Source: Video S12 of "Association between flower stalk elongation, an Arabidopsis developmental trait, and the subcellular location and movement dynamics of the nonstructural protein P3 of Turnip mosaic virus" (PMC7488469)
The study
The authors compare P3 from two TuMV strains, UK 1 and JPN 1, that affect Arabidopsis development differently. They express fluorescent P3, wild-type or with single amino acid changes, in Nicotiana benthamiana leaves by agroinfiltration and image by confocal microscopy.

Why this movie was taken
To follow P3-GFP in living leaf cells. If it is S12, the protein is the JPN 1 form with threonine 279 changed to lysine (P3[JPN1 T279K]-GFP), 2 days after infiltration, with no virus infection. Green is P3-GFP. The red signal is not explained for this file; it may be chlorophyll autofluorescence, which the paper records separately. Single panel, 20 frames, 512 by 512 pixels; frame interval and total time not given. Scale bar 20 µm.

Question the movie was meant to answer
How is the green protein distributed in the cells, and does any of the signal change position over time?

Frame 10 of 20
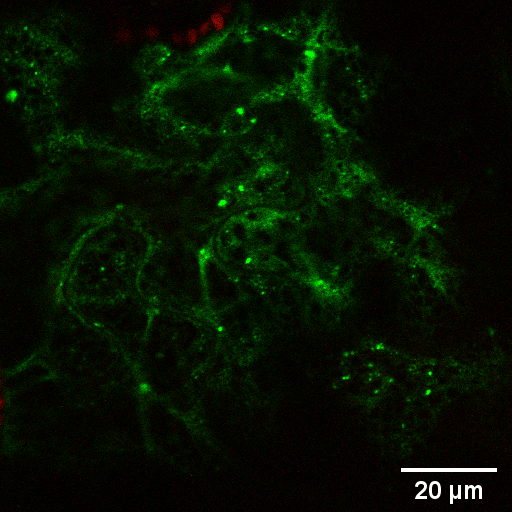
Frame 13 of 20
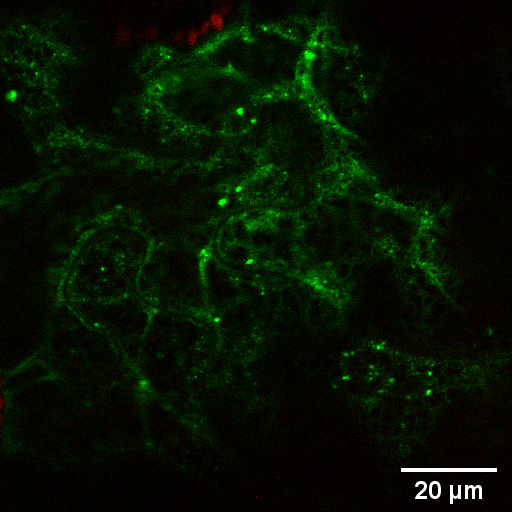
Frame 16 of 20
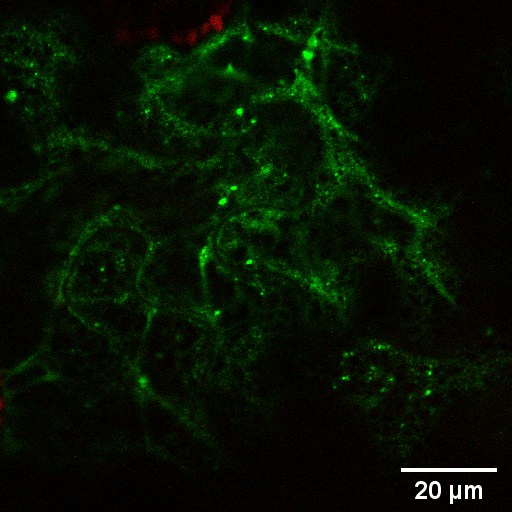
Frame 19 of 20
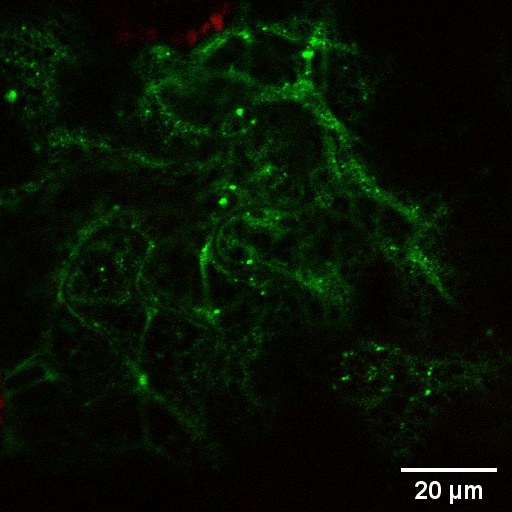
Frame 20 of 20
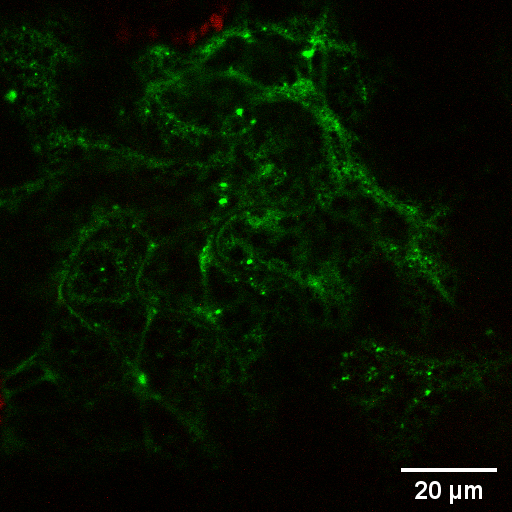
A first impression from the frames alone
A small body approaches a fixed larger one, stops at a set distance, then moves around it. Seen: the smaller body closes from about 5 µm to about 3.4 µm between frames 11 and 16, holds that distance through frame 19, then shifts 1.5-1.8 µm in one interval at nearly unchanged radius while the larger body stays put. Plain transport along a strand would not obviously stop and then follow an arc. Inference: both bodies may sit on the rim of an unlabelled round organelle, or be joined by a membrane link of limited length. A shared ER tubule or local flow around an obstacle is also possible. The notes report the approach and the swing but treat fusion as a possible outcome; the constant radius suggests a spacer or tether instead.

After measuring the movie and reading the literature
A moving viral-protein speck passes a stationary one
In one event, a small speck of viral protein approaches a fixed one, pauses and shifts sideways, but its path runs nearly straight past at about 3.2 µm and gives no evidence of a tether; similar-looking passes in other movies are no more common than chance predicts.

The tests that would settle this could not be run: there is no ER or actin channel, no z information, no frame interval for this file, and the latrunculin movie gave one usable pair. What follows rests on one event.

Two bright P3-GFP bodies sit outside the rounded lobe. The large one stays nearly still. The small one hovers about 5 µm away until frame 11, drifts left to 3.4-3.6 µm in frames 16-19, then jumps 1.95 µm and ends above the large body at 3.38 µm. Drift is at most 0.55 pixel and jitter 0.03-0.06 µm, so the first reader's numbers are broadly right.

The arc is not shown. From frame 11 to 20 a straight line fits with rms 0.12 µm and passes 3.24 µm from the large body. A speck on such a path closes in and then changes distance little. What curvature there is goes the wrong way: the path sags toward the large body, whereas an orbit would bulge away. The hold is a pause, with only about 0.25 µm of progress in frames 16-19, and the swing is one interval.

Some results go against me. The residuals exceed jitter. A line through frames 11-19 misses frame 20 by 0.24 µm, constant radius by 0.13 µm. Over frames 16-20 alone, line and circle tie. This movie's only usable mobile-fixed pair is the hit itself (1 of 1; about 18% expected, P 0.17). A dark pocket lies beside the large body, and the small one keeps 2.75-3.3 µm from its centre in frames 11-19, though not in frame 20. Steering around that pocket is possible.

In the other movies 8 of 89 mobile-fixed pairs show a similar pass, six of them in the movie that should be wild-type JPN1 P3. Rotating the partner at random gives about 12%. So there is no excess that would call for a link between bodies. The gap between the two bodies also carries P3 label, so they do not outline a single hollow organelle.

The paper already describes Video S12 as static aggregates with some mobile puncta, tracks wild-type particle pairs that approach and separate (Figure S3), and shows wild-type puncta on ER and along actin (Figures 1 and S4). Runs and pauses are known for organelles in these leaves (PMC13680970). I read the event as ordinary stop-and-go transport past a stationary aggregate, about 80% likely. The path is seen; the track, the motor and the absence of any tether are inferred.

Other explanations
(1) Tether or spacer between S and B (about 5%). For: radius SD 0.086 µm in frames 16-20 and better prediction of frame 20 (0.13 vs 0.24 µm). Against: separation changed freely from 5.0 to 3.4 µm, B was not visibly pulled by the 1.95 µm jump, curvature before it is the wrong way; no excess of such pairs elsewhere. A slack tether that only limits distance cannot be tested. (2) Both bodies on the rim of one unlabelled round organelle (about 5%). For: a dark pocket lies on B's right in frames 11-20, and S stays 2.75-3.3 µm from its estimated centre in frames 11-19. Against: frame 20 jumps to 4.2 µm from that centre, the sector between B and S is labelled rather than dark, and red there is 5.6 vs 4.0 background, giving no sign of an in-focus chloroplast. (3) S steered around the dark pocket or along one bent ER polygon beside B (about 10%): fits frames 11-19 as well as a straight pass does; needs no S-B link. (4) Drift or decoding artefact: rejected (0.55 px drift against a 17.7 px displacement).

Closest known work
Nearest: PMC7488469 (source, opened): the same kind of particle motion past or beside other P3 bodies (Figure S3) and this video described in general terms; not there: the pair measurement for this one event. PMC13680970 (passages opened): runs and wiggling pauses of organelles in N. benthamiana leaf cells; different cargo. PMC5853478 (passages opened): Golgi bodies cluster temporarily, then go on along their own trajectories; ER tethering tested by optical trap; different cargo. PMC3953408 (passages opened): mitochondria turn along circular actin bundles in root hairs; curved track, other cell and cargo. Nothing biological is left as new beyond a description of one pass.

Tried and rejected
Line versus circle about B: over frames 11-20 line rms 0.116 µm versus radius SD 0.53 µm; over 16-20 a tie. Free circle 11-20: centre on the opposite side from B, rms 0.165 µm by algebraic fit, no better than the line. Prediction of frame 20: favours constant radius (0.13 vs 0.24 µm), reported against my reading. Pocket test: distance nearly constant in frames 11-19, lost in frame 20; this replaces my first statement, which gave only frames 16-20. Pair search: windows 16 of 234 against random-point rates 4.2-6.4%; per pair, other movies 8 of 89, null about 9.1 of 75, P(null at least as many) 0.29, 0.72, 0.77 and 1.0 for s021, s015, s017 and s019; main 1 of 1, P 0.17. The detector finds the reported pair. Limits: hits in s017 come from 4 mobile tracks, links may swap identity, pixel thresholds are not rescaled for s015/s019, z unknown.

